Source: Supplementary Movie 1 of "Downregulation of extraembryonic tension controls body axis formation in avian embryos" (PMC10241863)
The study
The authors measure and alter the tension of the vitelline membrane, the protein layer around the yolk to which the early chicken embryo is attached, and test how this affects early embryo development. One manipulation is the "filter sandwich": a second piece of windowed filter paper is added to an embryo already cultured on its membrane on one filter paper.

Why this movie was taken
It is the control for the filter-sandwich movies, showing an embryo with a single filter. Controls are chicken embryos at about 1.5 days of incubation (mostly stages HH9 to HH11, about 8 to 12 somites), cultured outside the egg on a thin layer of albumen-based medium in a glass-bottom dish on a heated stage. Greyscale image, apparently transmitted light, with no fluorescent marker mentioned; 5x objective, tiles stitched to cover the whole embryo (hence the stepped white and black borders). One panel, anterior to the left. Printed clock runs from 0 to about 16 h over 33 frames, about 30 min apart. Scale bar 500 µm.

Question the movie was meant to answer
How do the shape and size of the body axis, especially its posterior part, change over time in an unperturbed cultured embryo?

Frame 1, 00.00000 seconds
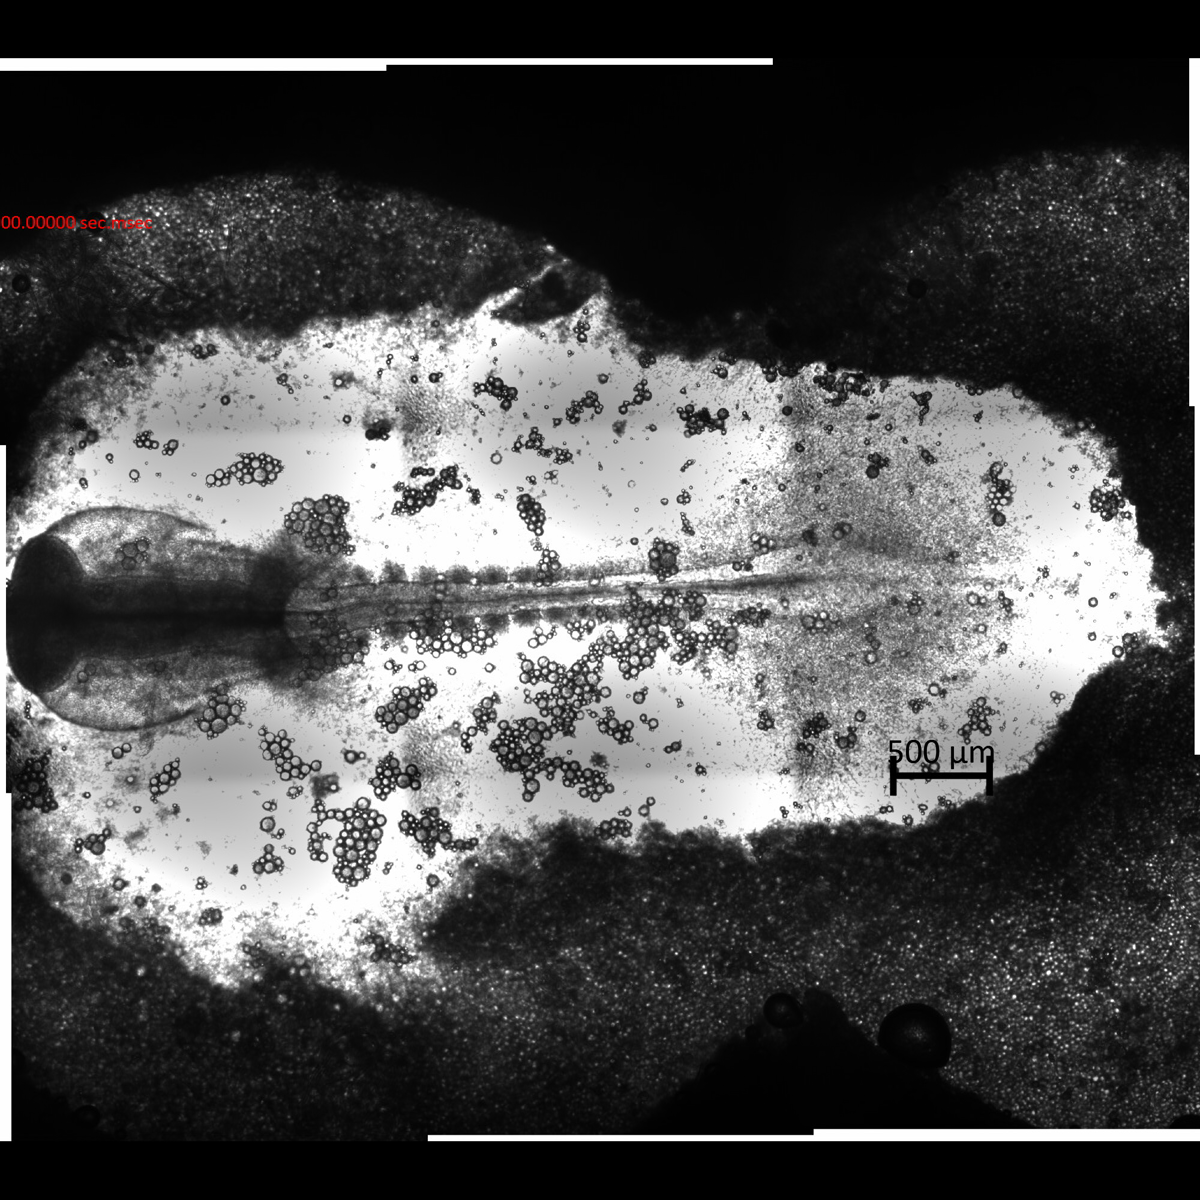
This is a chick embryo of about 1.5 days, a thin sheet of tissue held flat on the vitelline membrane. Yolk-laden area opaca cells block the light around the translucent area pellucida, where the body axis forms. At the rim, the area opaca normally crawls outward on the membrane and helps keep the sheet taut. Meanwhile, the axis builds from head to tail: progenitors around the regressing node and in the tail region feed neural tube, notochord and presomitic mesoderm, which segments into somites roughly every 90 minutes in chick. Posterior tissue must therefore elongate and narrow while attached to a stretched substrate. This single-filter control shows how that proceeds without added membrane manipulation.

The embryo already has a thick, light-absorbing head, with a broad forebrain end and, behind it, a curved edge that is probably the anterior intestinal portal, the opening of the foregut. About eight somite pairs, some hidden by yolk droplets, flank the trunk neural tube, fitting HH9 to HH10. Farther back, the paired neural folds diverge into a still-open neural plate, and the axis fades into a broad, hazy field of unsegmented mesoderm and progenitors. So head and trunk are organised, while the posterior body remains wide, flat and largely unbuilt.

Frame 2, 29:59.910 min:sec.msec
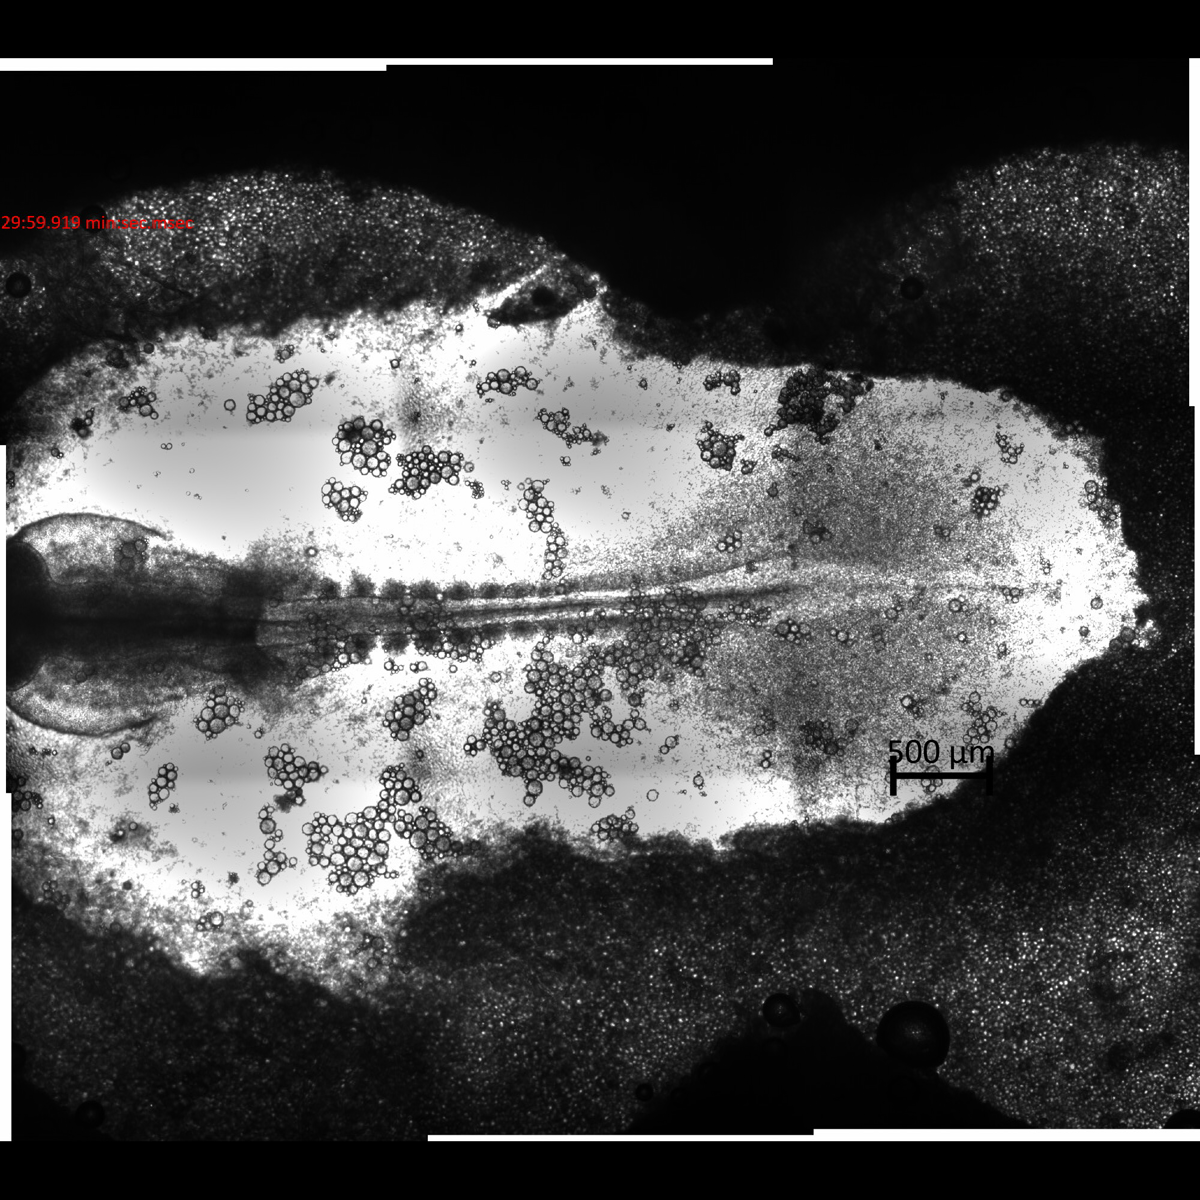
The whole embryo has been carried headward, its front more than its tail. Head, foregut edge and somites move together by about 150 to 180 µm and the somites keep their spacing, while the posterior margin of the area pellucida follows by only about 90 µm. Stage drift alone would move everything equally, so the sheet has probably also settled or stretched unevenly along the axis; half an hour is too short to read this as posterior growth. The forebrain tip now lies outside the imaged area, so axis length must be judged from the portal or somites backward.

At the tail end, the neural folds still diverge into an open plate, but the mesoderm on either side looks denser and more sharply grained, and a thin midline line, probably the remaining primitive streak, is easier to see. Progenitor cells may be packing toward the midline, although a focus change could do the same. No new somite is certain, as expected for a third of a segmentation cycle. Some yolk droplet clusters moved independently of the axis, so they are poor markers of tissue flow.

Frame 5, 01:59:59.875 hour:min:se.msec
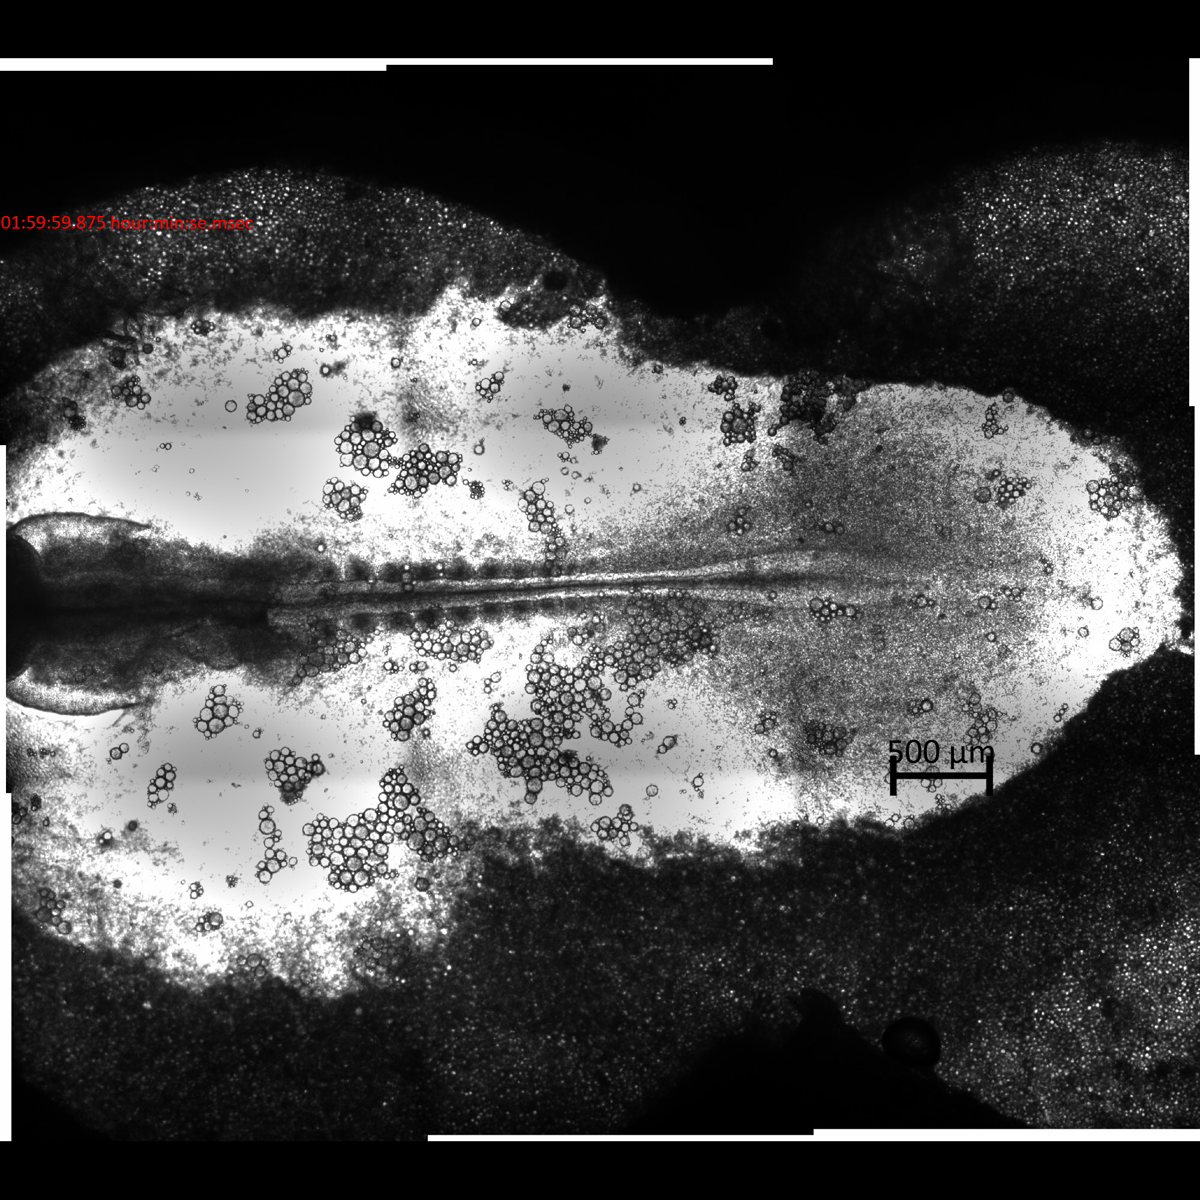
The posterior body has begun to elongate. Somites and foregut edge barely move along the axis, but the posterior margin of the area pellucida retreats tailward by about 200 µm, mostly in the last hour. The tissue around the flared neural folds moves tailward by about 100 to 120 µm, the dense dark midline reaches somewhat farther, and the folds lie closer together, while the hazy mesoderm and progenitor field spreads behind them. This displacement, absent in the trunk but large at the tail, indicates tissue stretching or growth, unlike the earlier whole-embryo shift.

Node regression, convergence of cells to the midline and progenitor supply probably drive the axial part. The margin's retreat could also reflect the area opaca pulling on the sheet, which this movie cannot separate. About nine to ten somites can be traced, so perhaps one has been added.

Just in front of the foregut opening, a small rounded bulge now shows on one flank only, probably the heart tube starting to bow sideways. Tissue beside the foregut has become denser and the outlines flanking the head narrower, probably head and body folds lifting and closing in, though focus may contribute.

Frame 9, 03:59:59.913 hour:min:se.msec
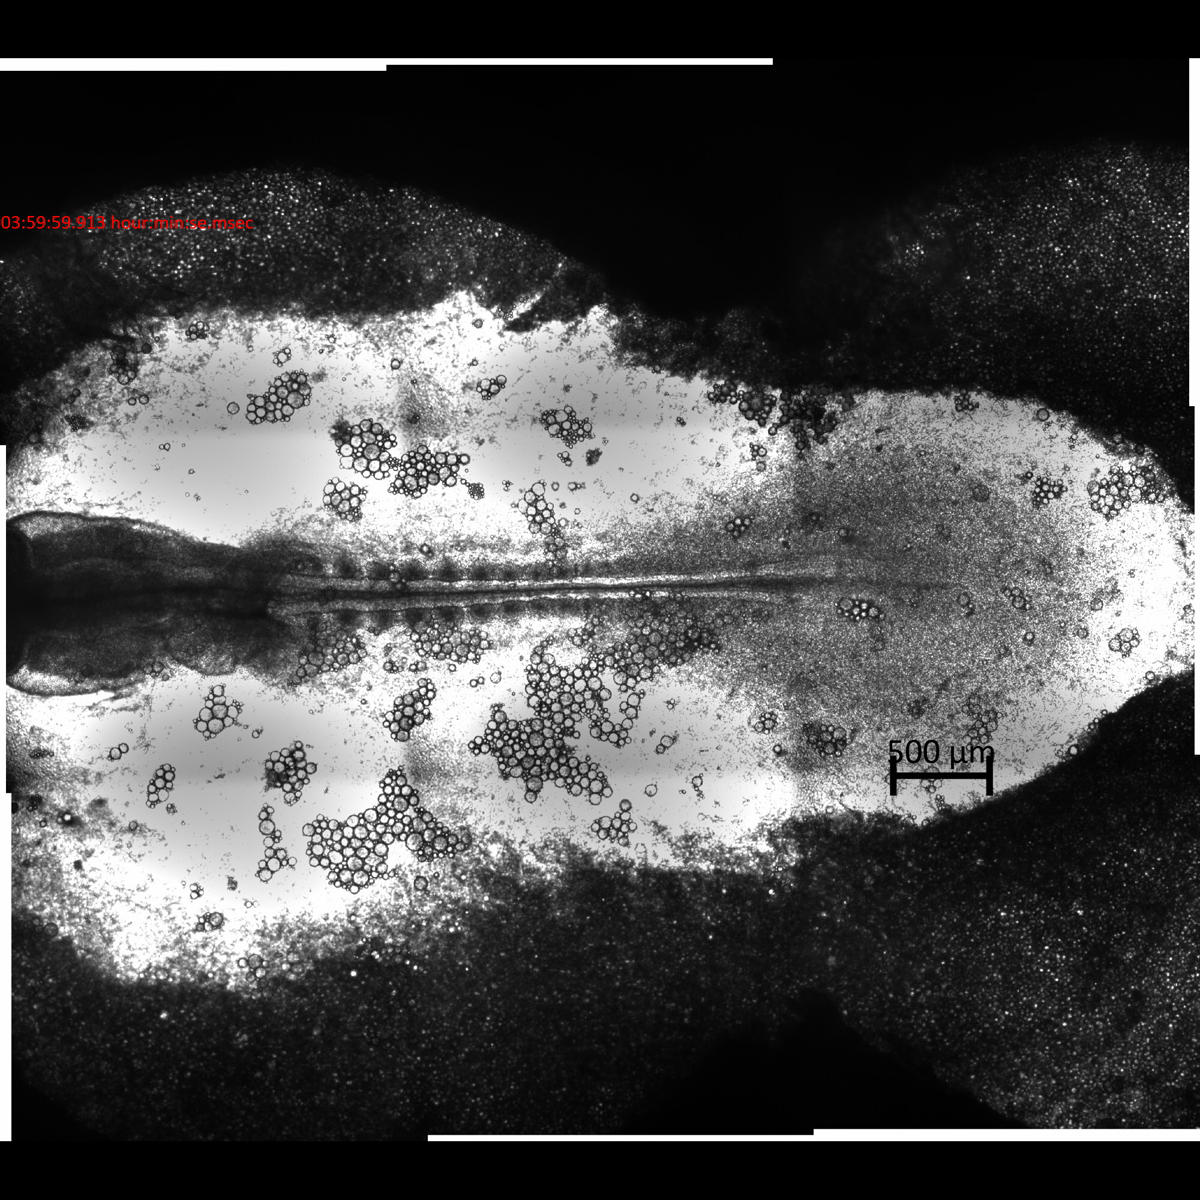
The embryo lengthens its axis by stretching in both directions. The somite row slides headward as a block by about 70 µm, while the tissue around the flared ends of the neural folds moves tailward by roughly 100 to 150 µm, and droplet clusters out on the flank stay fixed, so this is not stage drift. The unsegmented region between lengthens by about 200 µm. A droplet cluster beside the folds moves about as far as they do, here agreeing with the tissue.

Across the axis, the folds come closer together, and on one flank the hazy mesoderm pulls away from the area opaca border, leaving a clearer strip. Tissue moving inward as the body lengthens fits convergence and extension, with progenitors probably adding cells behind. Thinning at the mesoderm's edge could contribute. The rear margin of the area pellucida has left the field, so its stretch can no longer be measured.

The foregut edge stays in place, so the approaching front somites close on it by roughly 100 µm. Tissue along the head has become denser, and the one-sided bulge in front of the foregut opening is now a rounded sac, probably the looping heart tube. About ten somites can be traced on the less covered side.

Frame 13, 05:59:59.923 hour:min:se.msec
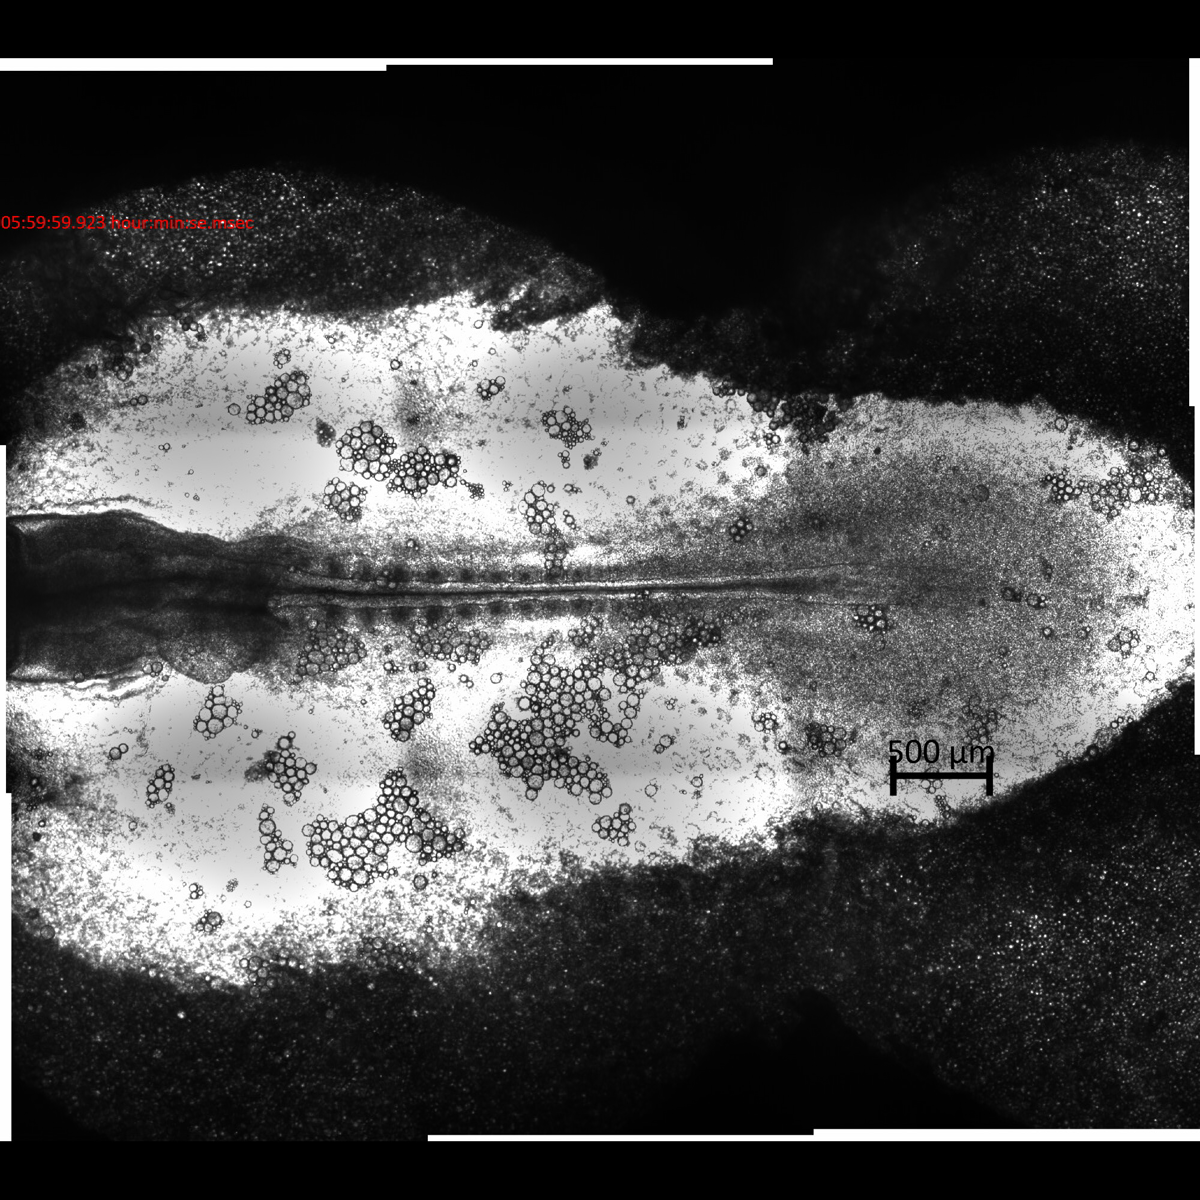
The heart region becomes more clearly built while the axis keeps extending. Just in front of the foregut opening, the rounded sac swells farther out of one flank and gains a clearer outline, with no matching bulge opposite. This strengthens the earlier heart reading: it is probably the fused heart tube bowing sideways. Chick hearts normally loop to the right, but I can't tell which side faces us. Half-hourly frames can't show beating.

The head narrows slightly as its flank tissue draws inward, leaving thin wrinkled sheets beside it, consistent with body walls lifting and folding under.

Posteriorly, the neural folds converge further and the tissue at their flared ends moves tailward by roughly 60 to 80 µm. The somite row again slides headward by about 70 µm, so the region behind it still lengthens from both ends, and the front somites come about 100 µm closer to the foregut edge, as expected if the foregut is being enclosed. The mesoderm field behind spreads tailward, and the area opaca border edges inward on one flank. Convergence and progenitor addition still explain this best. About ten to eleven somites can be traced.

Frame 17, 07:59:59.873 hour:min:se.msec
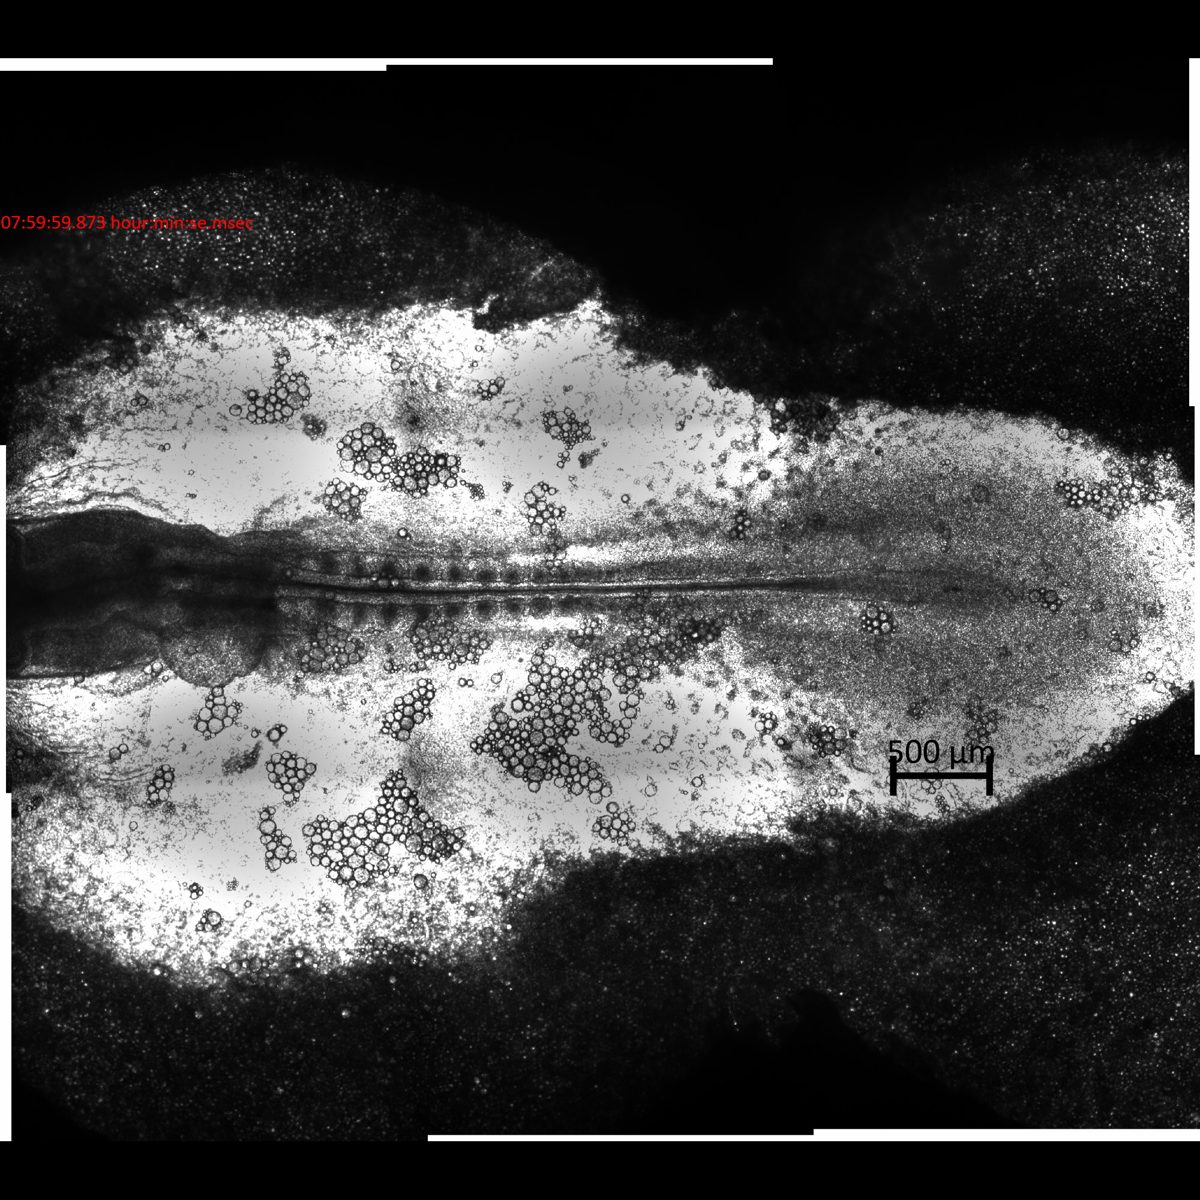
The embryo is now turning its open posterior neural plate into a narrow trough. The neural folds draw together, closing the gap near their flared ends, while the end of the dark, narrow midline advances about 100 to 150 µm tailward. The surrounding tissue and a nearby droplet cluster move tailward by only about 35 to 50 µm, so most of this advance is closure spreading along the plate rather than tissue being carried back. Behind the folds, the progenitor region shows as a denser midline patch that also shifts tailward, as expected if node regression and the supply of new cells continue.

The mesoderm withdraws from one posterolateral flank, leaving a clearer strip with scattered dark clumps, which could be blood-forming clusters or yolk-laden cells. Convergence or local thinning could explain the clearing.

The probable heart sac becomes rounder and bulges farther out, supporting continued looping. Wrinkles now fan out from the head into the adjoining sheet, suggesting that head folding is pulling or buckling it. The somites keep sliding headward, the front ones by about 40 to 50 µm and later ones by up to 80 µm, so they approach the nearly fixed foregut edge. About eleven can be traced.

